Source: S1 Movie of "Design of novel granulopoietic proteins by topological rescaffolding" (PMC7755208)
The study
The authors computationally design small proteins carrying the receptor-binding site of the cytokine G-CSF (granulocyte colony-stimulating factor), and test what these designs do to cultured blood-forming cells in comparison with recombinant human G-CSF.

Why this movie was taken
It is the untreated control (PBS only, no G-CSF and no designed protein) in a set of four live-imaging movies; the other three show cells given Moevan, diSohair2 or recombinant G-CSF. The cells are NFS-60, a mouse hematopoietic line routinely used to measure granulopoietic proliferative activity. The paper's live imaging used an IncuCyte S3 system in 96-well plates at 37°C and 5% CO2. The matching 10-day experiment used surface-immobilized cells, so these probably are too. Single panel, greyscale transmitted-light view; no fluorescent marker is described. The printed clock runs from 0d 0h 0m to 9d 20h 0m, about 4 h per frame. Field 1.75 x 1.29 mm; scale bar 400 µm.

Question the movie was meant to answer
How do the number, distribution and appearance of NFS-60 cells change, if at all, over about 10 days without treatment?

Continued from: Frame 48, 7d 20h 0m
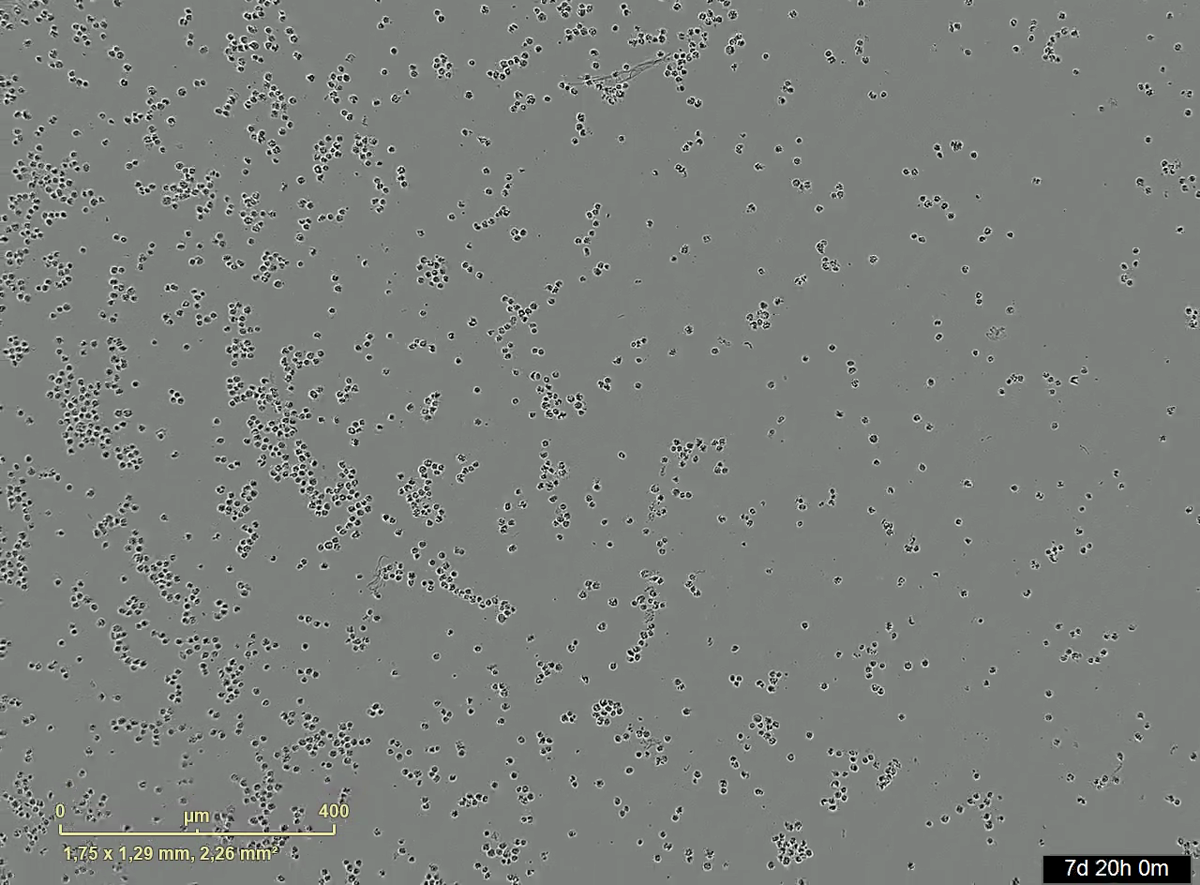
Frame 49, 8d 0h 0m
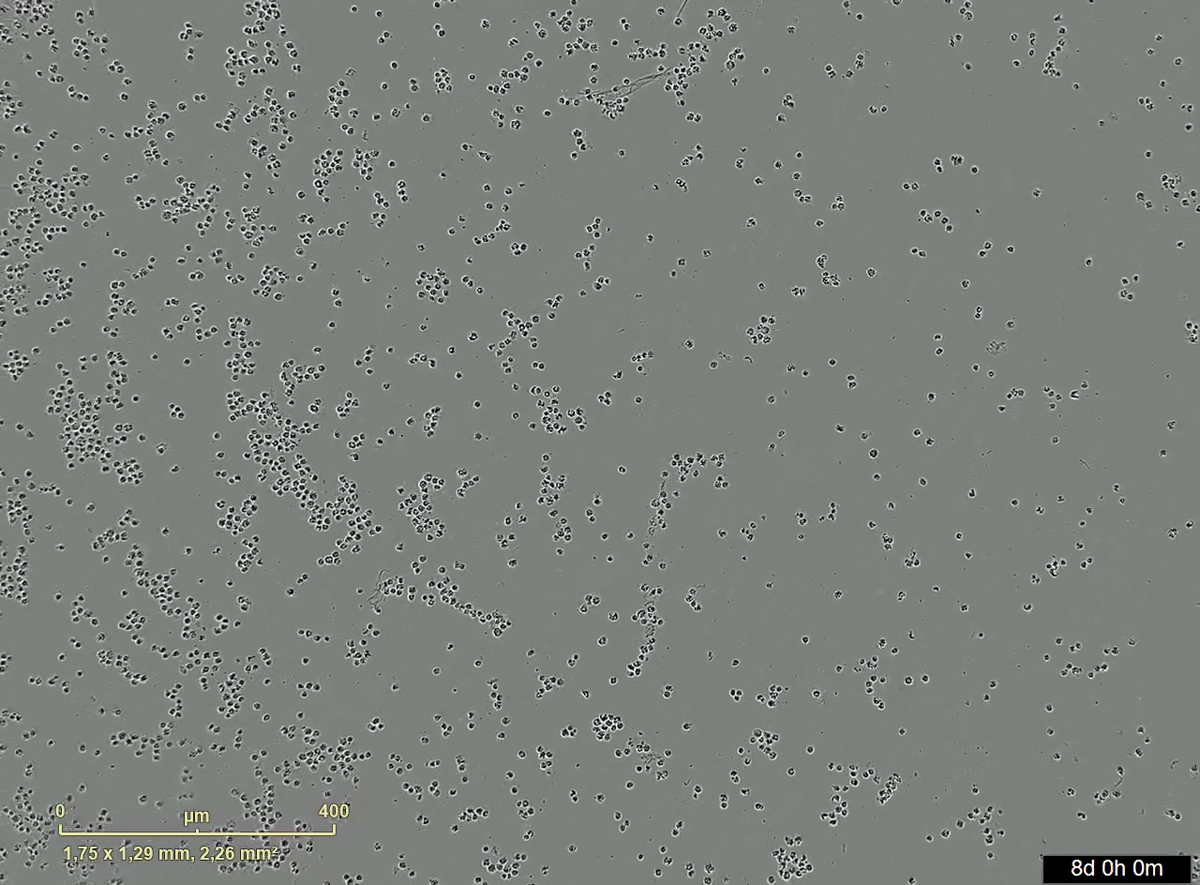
The NFS-60 population is essentially unchanged over these 4 h, neither growing, dispersing nor breaking down. The large clump, its side branch, the rosettes and most single cells keep their neighbours and move with the fibres as the view shifts. The cells and the fibre tip newly visible at the upper edge were therefore carried into view, and those cells were not born here. The two groups that had just tightened stay compact, so their cells can hold together once in contact, but neither gains members.

Cells moving little while the whole view shifts fits passive, weakly attached bodies better than sustained crawling. At eight days the field is still mostly bare, whereas all three treated populations have covered theirs by about now, so effective G-CSF-type or residual IL-3 signalling is very unlikely. Most bodies remain compact, dark-centred and whole, with little new debris, and persistent corpses still cannot be told from quiescent survivors.

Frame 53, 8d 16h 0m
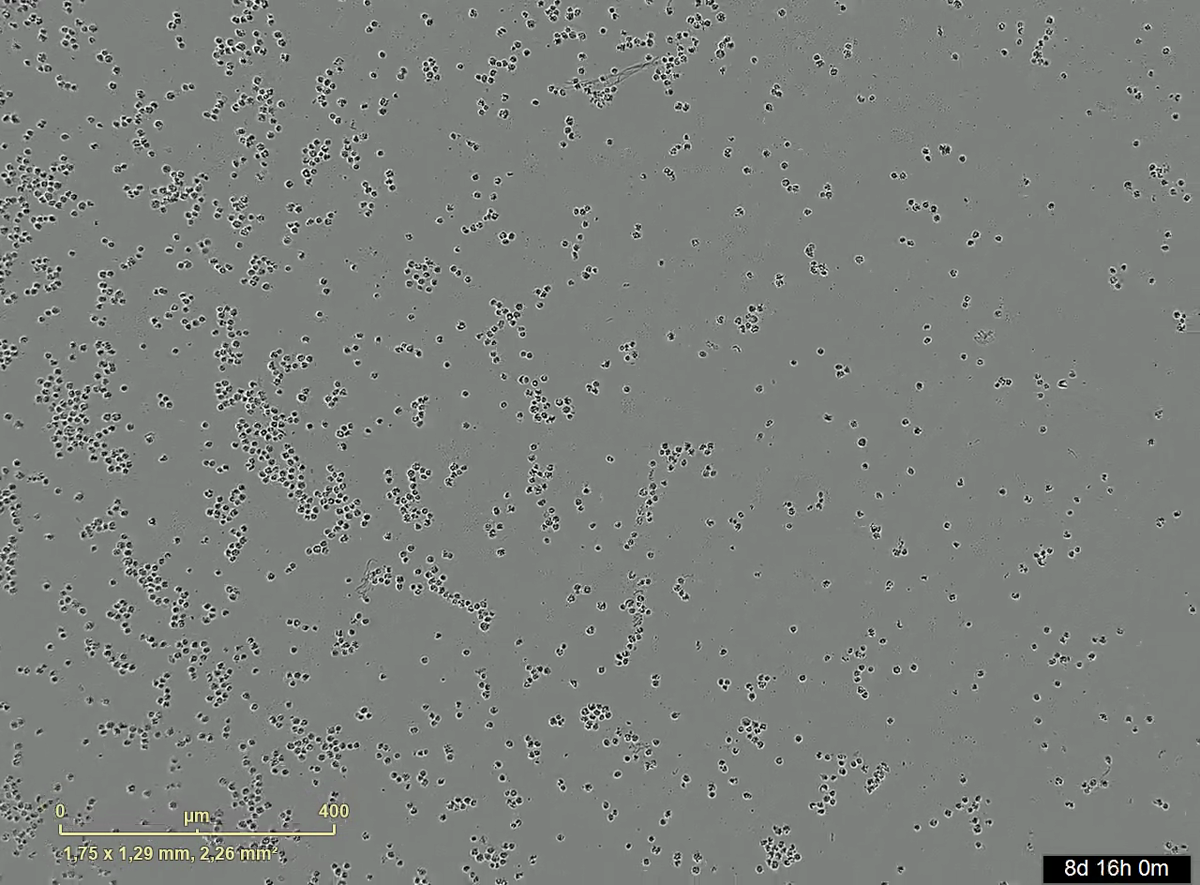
The NFS-60 population stays inert over these 16 h, with no growth, dispersal or obvious loss of cells. The large clump, its side branch, the rosettes and the arched chain keep nearly all their neighbours. The whole view steps away and back between scans, carrying cells and fibres together, yet the groups do not loosen. View displacement alone is therefore poor evidence of a disturbance in the well.

The one change is in the background: over the last 8 h, fine specks far smaller than cells become about three times as numerous around the crowded groups and in open areas, and they keep their places relative to the cells, so they lie on the surface. Slow shedding of vesicles or fragments by degenerating cells could produce them, since no phagocytes are expected here to remove such material, but precipitate could too. The cells' own sharpness does not rise to match, so focus explains little of it. Cell bodies remain compact and mostly whole, so this is not a wave of lysis. The lack of expansion still fits absent mitogenic signalling, without showing whether any cells survive.

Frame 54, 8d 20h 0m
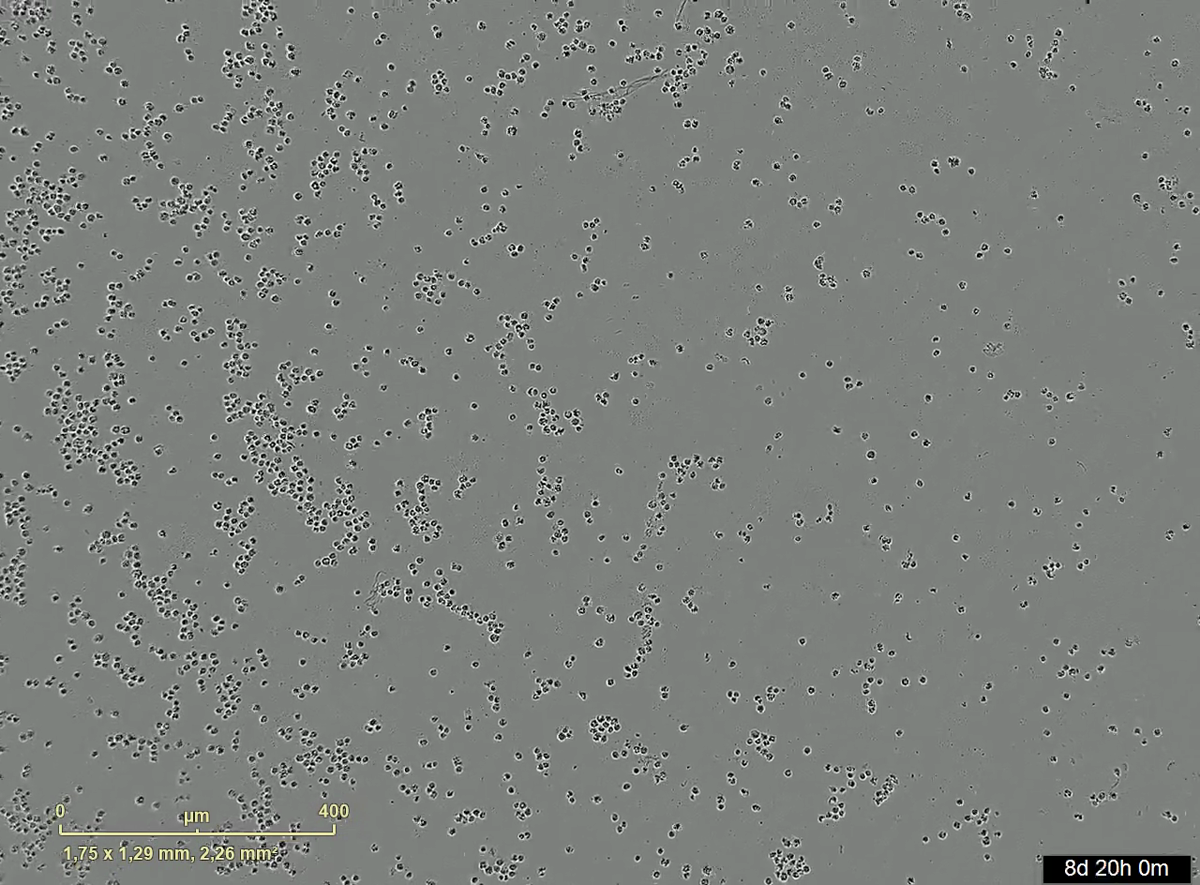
The NFS-60 population remains inert over these 4 h. The large clump, the dense group beside it, the rosettes and the arched chain keep almost all their neighbours and move with the fibres as the whole view shifts, so cells newly seen along the crowded edge were carried into view. No group gains cells as division would require, and none visibly breaks up.

The fine material noted at 8 d 16 h is still there. Much of it lies in small granular patches between the groups, and several keep their places relative to nearby cells. This persistence and patchiness make a passing focus change a weaker explanation, and suggest debris resting on the surface. Remnants of cells that disintegrated locally would fit, as would shed vesicles or settled precipitate, but no cell is seen turning into a patch. Most bodies stay compact and whole, so any breakdown is slow, as expected if unsupported cells decay without phagocytes; survival of the rest remains untested.

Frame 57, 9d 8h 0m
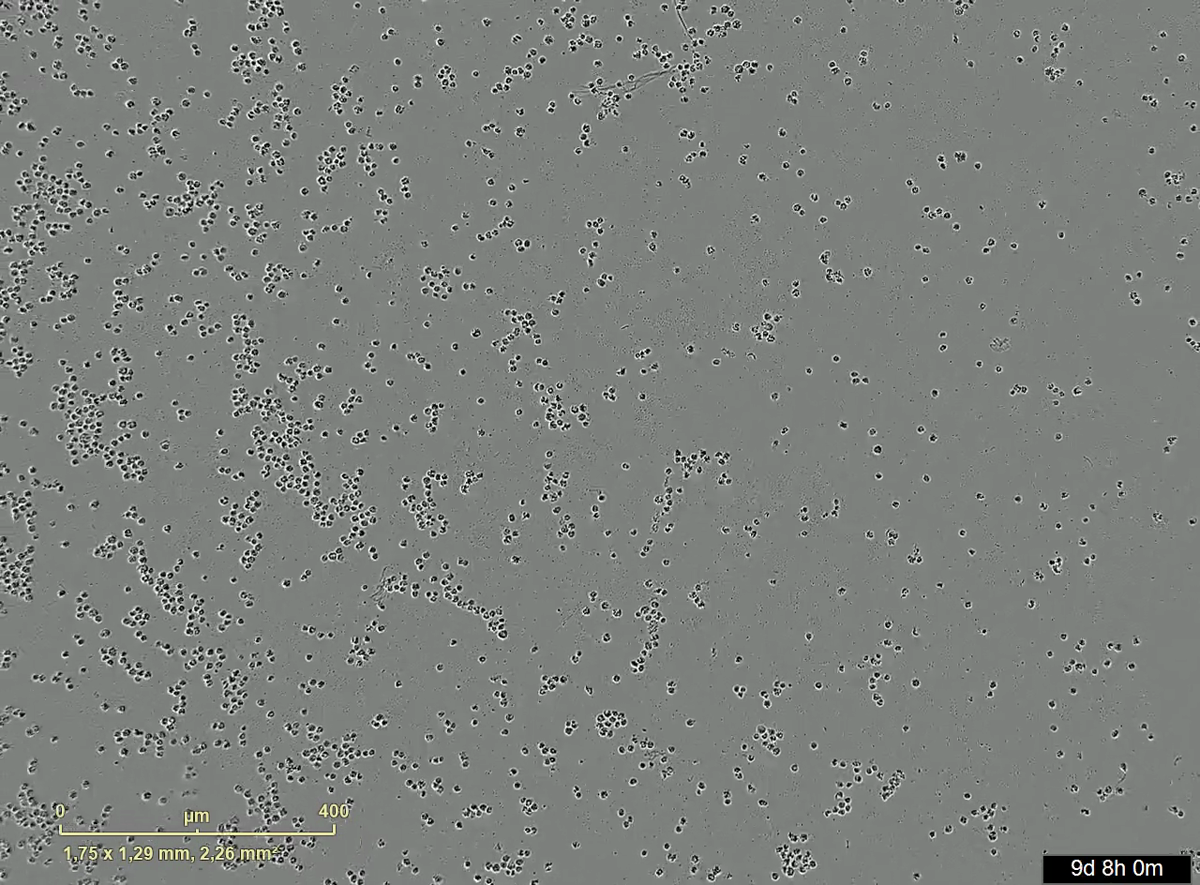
The NFS-60 cells stay inert for another 12 h, while fine particulate material builds up around them. The large clump, the rosettes, the arched chain and most single cells keep their neighbours and move with the fibres as the view shifts, so there is no sign of division, sustained crawling or clump breakup.

The specks change little in the first 4 h, then by 9 d 4 h become much more widespread, especially on open substrate in the middle of the field, and are still there 4 h later. No matching loss of cell bodies is visible, so whole cells disintegrating on the spot, which I favoured at 8 d 20 h, cannot easily explain this spread. Vesicles or small fragments shed by many degenerating cells could settle this way, as could precipitate from ageing, evaporating medium; microbial growth is also possible. A focus change may exaggerate the rise. The specks therefore do not show that the cells are dying, and viability remains unresolved.

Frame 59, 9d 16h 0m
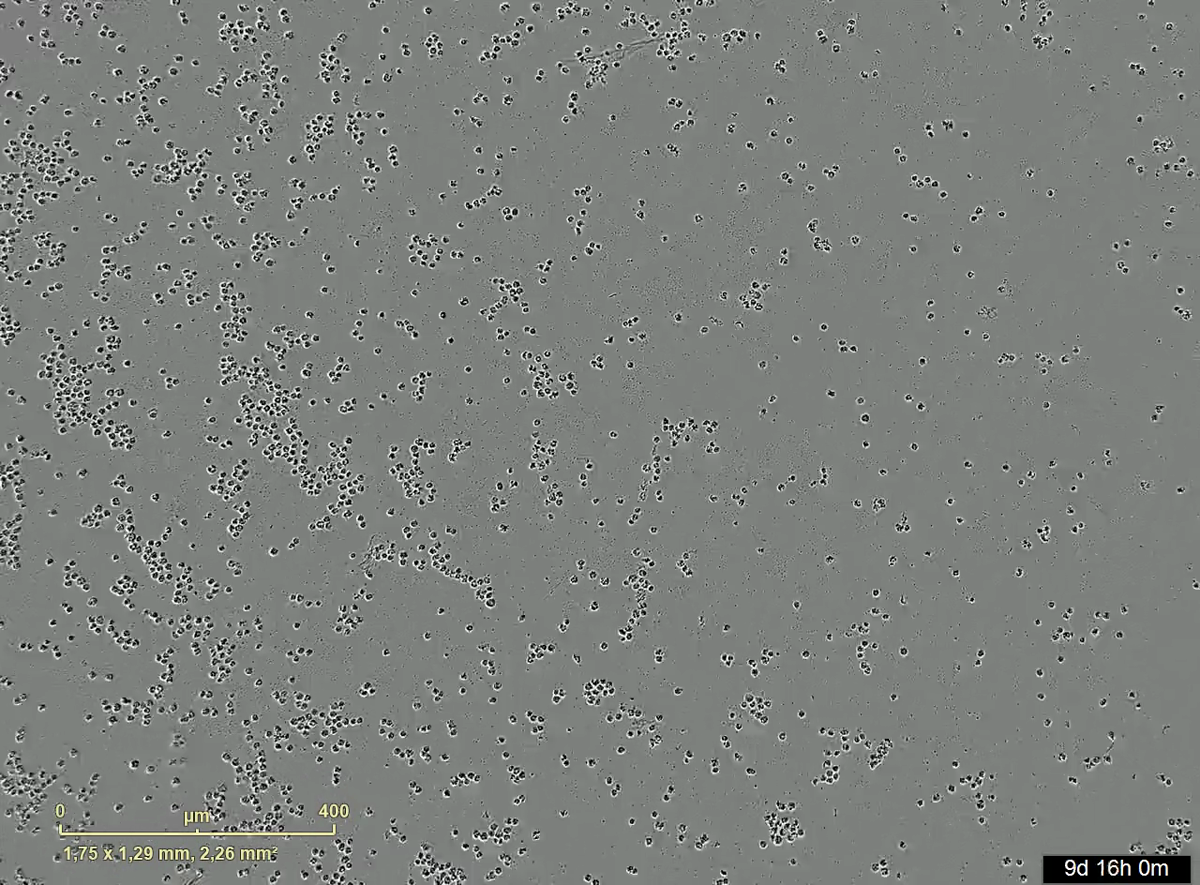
The NFS-60 population stays inert for another 8 h, neither growing nor breaking up, while fine particles continue to collect around it. The large clump, its neighbouring group, the rosettes and the arched chain keep nearly all their neighbours and travel with the fibres as the view shifts, so cells entering at the lower edge were not born here.

The specks persist in the middle of the field and become somewhat more evident in the gaps between the crowded clumps, again without a matching loss of cell bodies. Slow shedding of vesicles or fragments, or precipitation in ageing medium, could do this; focus may add to the apparent rise. Fast bacterial growth now looks less likely, since bacteria in warm, rich medium would normally have overrun the well in the day since the specks appeared, though a slow contaminant remains possible.

A few pale, granular bodies on the sparse side stay in place, and may be remnants of dead cells that nothing clears. Most other cells remain compact and whole, so the lack of growth fits absent mitogenic signalling while survival stays unproven.

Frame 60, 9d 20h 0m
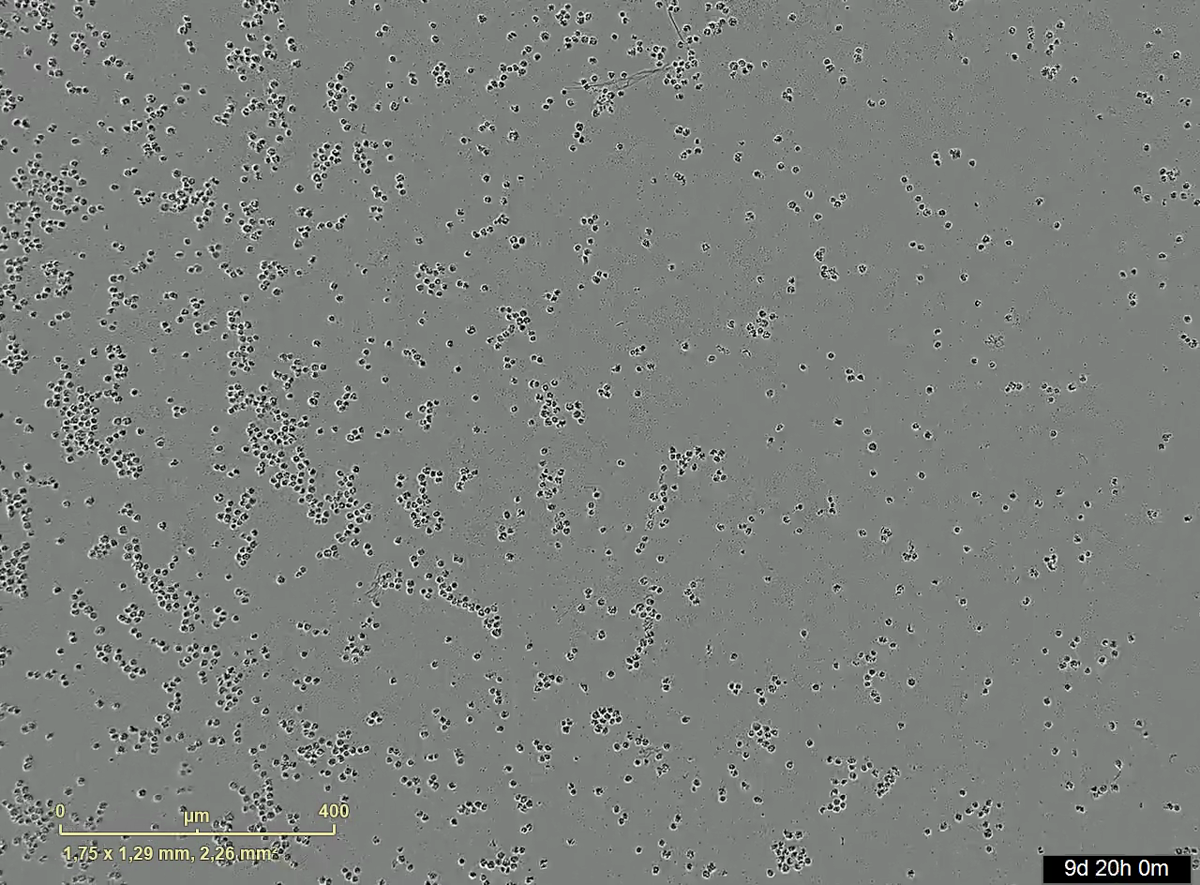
The NFS-60 population ends as it has been for days, neither growing, dispersing nor breaking down. The large clump, the rosettes, the arched chain and most single cells keep their neighbours and move with the fibres as the view shifts, so the cells and fibre segment newly seen at the upper edge were carried in. The fine particles and the pale granular bodies persist, with no clear loss of whole cells to explain the particles.

Medium exhaustion would cap growth in any such well long before ten days, so the late stillness alone says little. The stronger evidence is that no groups expanded during the first few days, when nutrients should still have been ample and when the number of cells in view fell slowly instead. Without effective G-CSF-type or IL-3 signalling, these cells probably left the cell cycle and many then died, their compact bodies persisting without phagocytes. The movie supports a non-proliferating baseline for comparison with the designed proteins, but without a viability marker it cannot show when, or how many, cells died.

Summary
NFS-60 cells normally depend on IL-3 or G-CSF: receptor pairing activates JAK-STAT, ERK and PI3K-Akt signalling, which supports division and survival. In this PBS well, no agonist was added and the population never expanded. Between 0 and 4 h most cells shrank and many became granular or lobed, a change that fits early apoptosis and is not seen in the treated wells; in the same step the cells in view fell by roughly half and the density gradient reversed, probably by passive transport. A few cells then turned pale or blistered. From 20 h to about 1 d 12 h, loose cells packed into clumps and rosettes. The number in view fell by a further quarter from 4 h to about 3.5 d, mostly in the first day and a half, and then held. Long still periods were broken by bouts of rearrangement, strongest around 3 d and from 6 d to 7 d 8 h, in which some cells moved beside fixed neighbours; this fits weakly attached cells nudged by fluid better than sustained crawling. From about 8 d 12 h fine particles appeared, becoming widespread by 9 d 4 h, while most cell bodies stayed whole. Without mitogenic signalling the cells probably stopped cycling, and many may have died without disintegrating.

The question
The movie answers this largely. Number: cells in view drop sharply between 0 h and 4 h, mainly through redistribution, fall slowly by about a quarter until 3.5 d, through death, drift out of view or both, and then stay level. Distribution: the gradient reverses by 4 h, cells gather by 1 d 16 h, then groups mostly persist with bouts of local change. Appearance: smooth, refractile cells, some of them angular, give way within 4 h to smaller, darker, often lobed ones, which remain mostly intact; fine particles accumulate late. In contrast, cells given recombinant G-CSF nearly cover their field by 1 d 16 h, those given diSohair2 by about 3 d, and those given Moevan by about 6 d 16 h. Lack of net growth here is therefore clear and specific to the untreated well, but balanced division and death, viability and time of death are not resolved.

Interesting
1. Fine particles spread from 8 d 12 h to 9 d 20 h, more than tenfold, largely in two steps, without matching loss of cell bodies, and stay fixed to the surface. They could be vesicles or fragments from degenerating cells, precipitate or slow microbial growth. The rise is well supported; its origin is not. Cell-free wells, annexin V and DNA staining, and microbial culture would separate these.

2. Shrinkage and lobing come within 4 h, yet compact bodies persist for days with little breakdown. They could be corpses that no phagocytes clear, or quiescent survivors. Both observations are well supported; viability is unknown. The treated wells' movies seem to start one scan later, so handling of the plate in that first step may have contributed. Live propidium iodide and caspase-3/7 imaging would time death, and late G-CSF or IL-3 rescue would reveal survivors able to divide.

3. Clumps tighten by 1 d 16 h and later reshape, with one cluster travelling about 50 µm largely as a unit near 6 d 4 h. Cells may stick to each other more than to the surface; moderately likely, though crawling by some is possible. Minute-scale imaging, fixed cells, inert beads and actin or integrin inhibitors would test this.

